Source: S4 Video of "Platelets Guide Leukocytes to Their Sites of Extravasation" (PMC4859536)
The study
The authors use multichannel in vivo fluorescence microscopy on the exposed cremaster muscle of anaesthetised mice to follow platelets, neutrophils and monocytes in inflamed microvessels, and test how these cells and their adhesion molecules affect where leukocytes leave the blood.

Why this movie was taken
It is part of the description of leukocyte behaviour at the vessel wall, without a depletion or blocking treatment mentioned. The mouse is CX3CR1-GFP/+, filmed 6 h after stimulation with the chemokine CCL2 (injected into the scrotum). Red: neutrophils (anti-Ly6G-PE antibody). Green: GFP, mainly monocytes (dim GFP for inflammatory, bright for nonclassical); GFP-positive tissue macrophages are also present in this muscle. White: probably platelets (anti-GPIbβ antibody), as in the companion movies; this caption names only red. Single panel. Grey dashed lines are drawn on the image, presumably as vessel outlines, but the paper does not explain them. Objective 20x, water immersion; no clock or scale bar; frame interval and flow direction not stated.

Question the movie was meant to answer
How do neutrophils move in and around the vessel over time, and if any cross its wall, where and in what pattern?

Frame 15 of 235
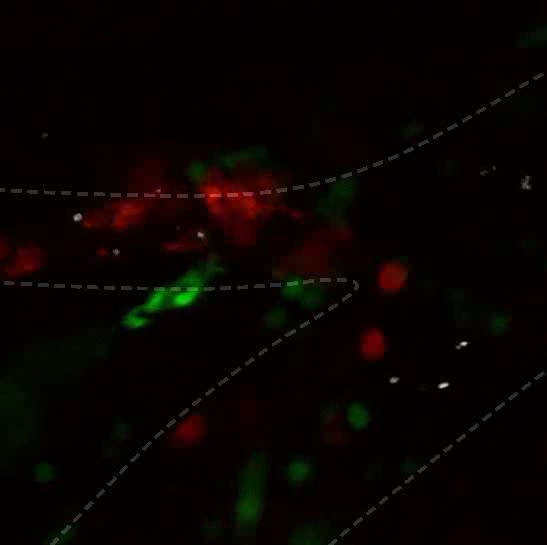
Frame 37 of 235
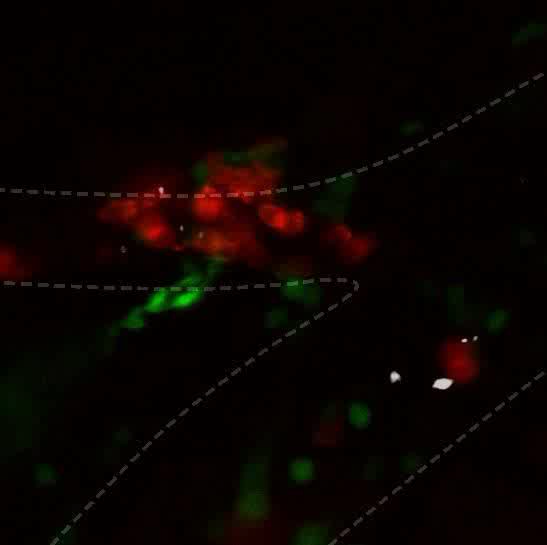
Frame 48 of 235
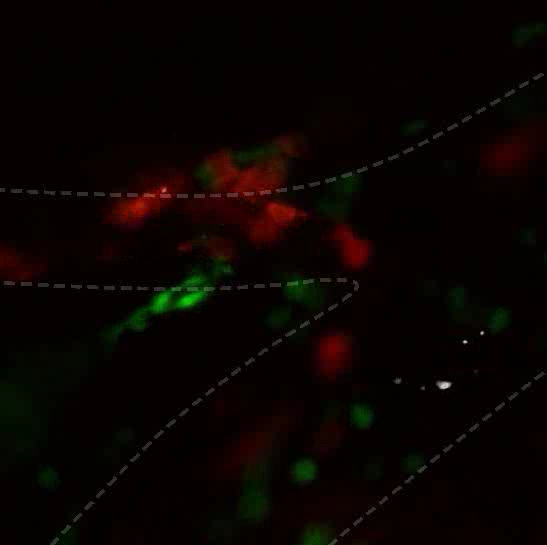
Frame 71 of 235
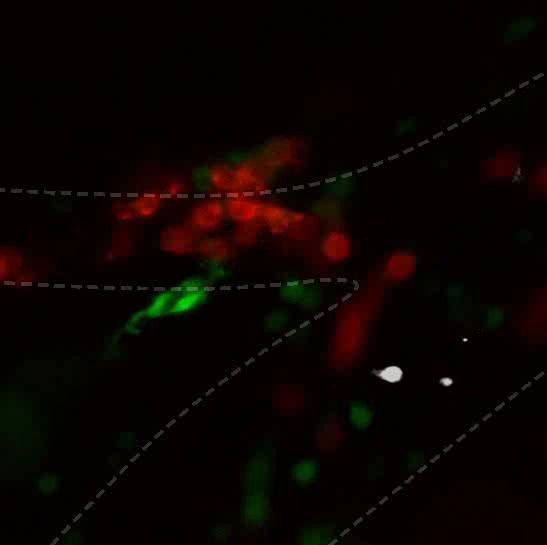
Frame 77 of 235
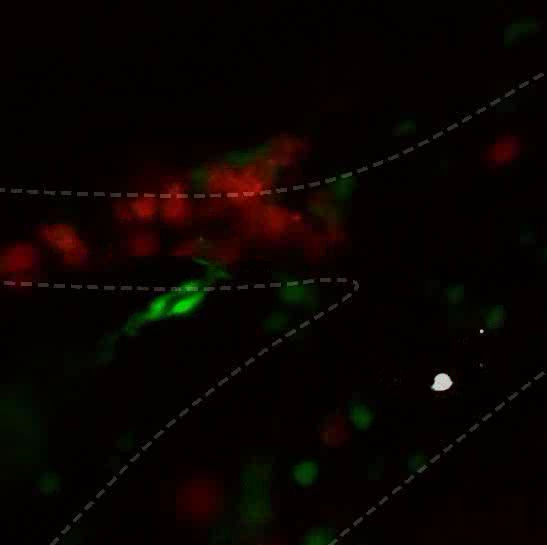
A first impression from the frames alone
Probable platelets return to one luminal spot directly beneath the neutrophil exit stretch. Seen: probable platelet signal lies on or within the luminal cluster at frames 7, 27, 47, 54, 61, 67, 101, 166, 168 and 174, with gaps between. The frame 7 contact comes just before the outward shift. No thrombus forms. Known: activated platelets can bind neutrophils through P-selectin-PSGL-1. Inference: platelets may mark or condition the exit site for later leukocytes, but neutrophils could equally have recruited them, and some gaps follow focus changes.

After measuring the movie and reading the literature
Platelets stick where neutrophils leave the vessel
In one small inflamed vessel, probable platelets are seen on and off at one fixed spot within a crowd of neutrophils that is leaving through the wall, which matches the paper's own main result that stuck platelets mark exit sites, though this movie alone does not show that they cause the exit.

Two things are not shown by this movie: that platelets cause neutrophils to leave, and that they leave and return rather than stay. The first needs depletion, which no supplied movie has; a direct test of the second was inconclusive.

Neutrophils gather in a small venule six hours after CCL2 and build a mass outside the upper wall. Within the crowd, white signal, probably platelets, appears at one place in 61 of 235 frames, against none in two blank discs. The tissue drifts downward early on; once corrected, the spot stays put. Of the ten frames listed by the first reader, eight have signal within 10 pixels of it; frame 27 is off the spot and frame 61 is very faint. A dim mottled patch is seen repeatedly, with brighter blobs at times. Some gaps go with softer focus and with fading white signal. Between detections the residual signal is only slightly above controls, so a resident deposit and repeated arrivals both remain possible.

Of eight separate neutrophil-rich discs, the two at the spot hold the most platelet signal, 31% and 23% of frames against 0-8%. Against a special role, five of six main platelet spots have almost no neutrophils, as do six of ten in S2. Platelets alone are thus not sufficient, and one overlap could be chance. Platelet signal does not predict outward growth (r=0.05, negative at longer lags), and neutrophil signal beyond the wall begins by frame 4, before the frame 7 contact, though the steep rise follows it.

One of three companion movies, S2, clearly repeats the layout, with a patch in a neutrophil cluster in 90% of frames.

The paper makes the general claim with its own counts. Platelets adhere first, at 'hot spots', more than 85% of adherent neutrophils sit with them, and leukocytes leave in groups, for which this very movie is cited. Fig 7B shows the same layout; Figs 2, 4, 5 and 7C give the depletion, blockade and signalling tests, and S2 and S3 Figs extend them to other stimuli. P-selectin/PSGL-1 matters for platelet-neutrophil contact; GPIbalpha does not for platelet adherence. The first reader's inference is therefore supported by the paper, not by this movie, and is not new.

A single GFP-bright cell seems to extend a process along the spot after about frame 85. Macrophage-made exit sites are known in gut, but without depth this may be overlap, and I rate it unlikely.

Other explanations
1. Repeated arrivals at one sticky spot: bright blobs come and go (frames 7, 50, 160, 175-177), and undetected frames keep no clear residual signal. About 0.35.
2. Neutrophils recruit or trap the platelets. For: white and red occupancy correlate weakly across overlapping discs (rho 0.31, p unreliable). Against: fixed platelets sit where neutrophils are absent; the paper times platelets first. About 0.15; order cannot be read here.
3. Chance overlap of a common platelet spot with a neutrophil cluster: 1 of 6 main spots is neutrophil-rich, so one overlap is not surprising. About 0.2 for this movie on its own; the paper's >85% colocalisation argues against it.
4. Artefact (autofluorescence, bleed-through, noise): blank discs 0 of 235, same look as platelets in S1-S3. Below 0.05; display clipping probably adds the mottled look.
5. Focus alone makes the gaps: sharpness r=0.23; white elsewhere 171 v 113 px when the site is on v off. A contributor.
6. A GFP-bright cell marks the place. About 0.08, untested.

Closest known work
PMC4859536 (opened; the source): same claim, assay and movie, with depletion and blockade. What is left over: only the on/off course at one spot, and the platelet spots without neutrophils, in single movies.
PMC10378177 (passages opened): vessel-associated CX3CR1-GFP macrophages make ICAM-1 hot spots for neutrophil exit in inflamed gut; other tissue, and no platelet role in the passages read.
PMC4961461 (abstract only): dermal perivascular macrophages push protrusions across endothelial junctions in steady state.
PMC10407253 (abstract only): first adherent neutrophils trigger hotspots for later ones.
PMC9672103 (abstract only): mast cells create hotspots at the pericyte layer.
PMC5116072 (abstract only): platelet-neutrophil crosstalk through P-selectin/PSGL-1 and GPIbalpha, lung.

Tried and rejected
Coupling of site signal to outward growth, five lags with circular shifts: no positive link. Uniqueness: rejected, 5 other spots have similar occupancy. More neutrophil signal when platelets are seen: red 0.37 with white, 0.39 without. Residual platelet signal in undetected frames: inconclusive, so my first, stronger 'resident deposit' reading was lowered. Rigid whole-field drift correction: rejected, landmarks move differently by region. First S2 measurement failed on memory, rerun. Sharpness as full cause of gaps: r=0.23 only. Cannot be run: depth, depletion or blockade on this vessel, arrival order before filming.

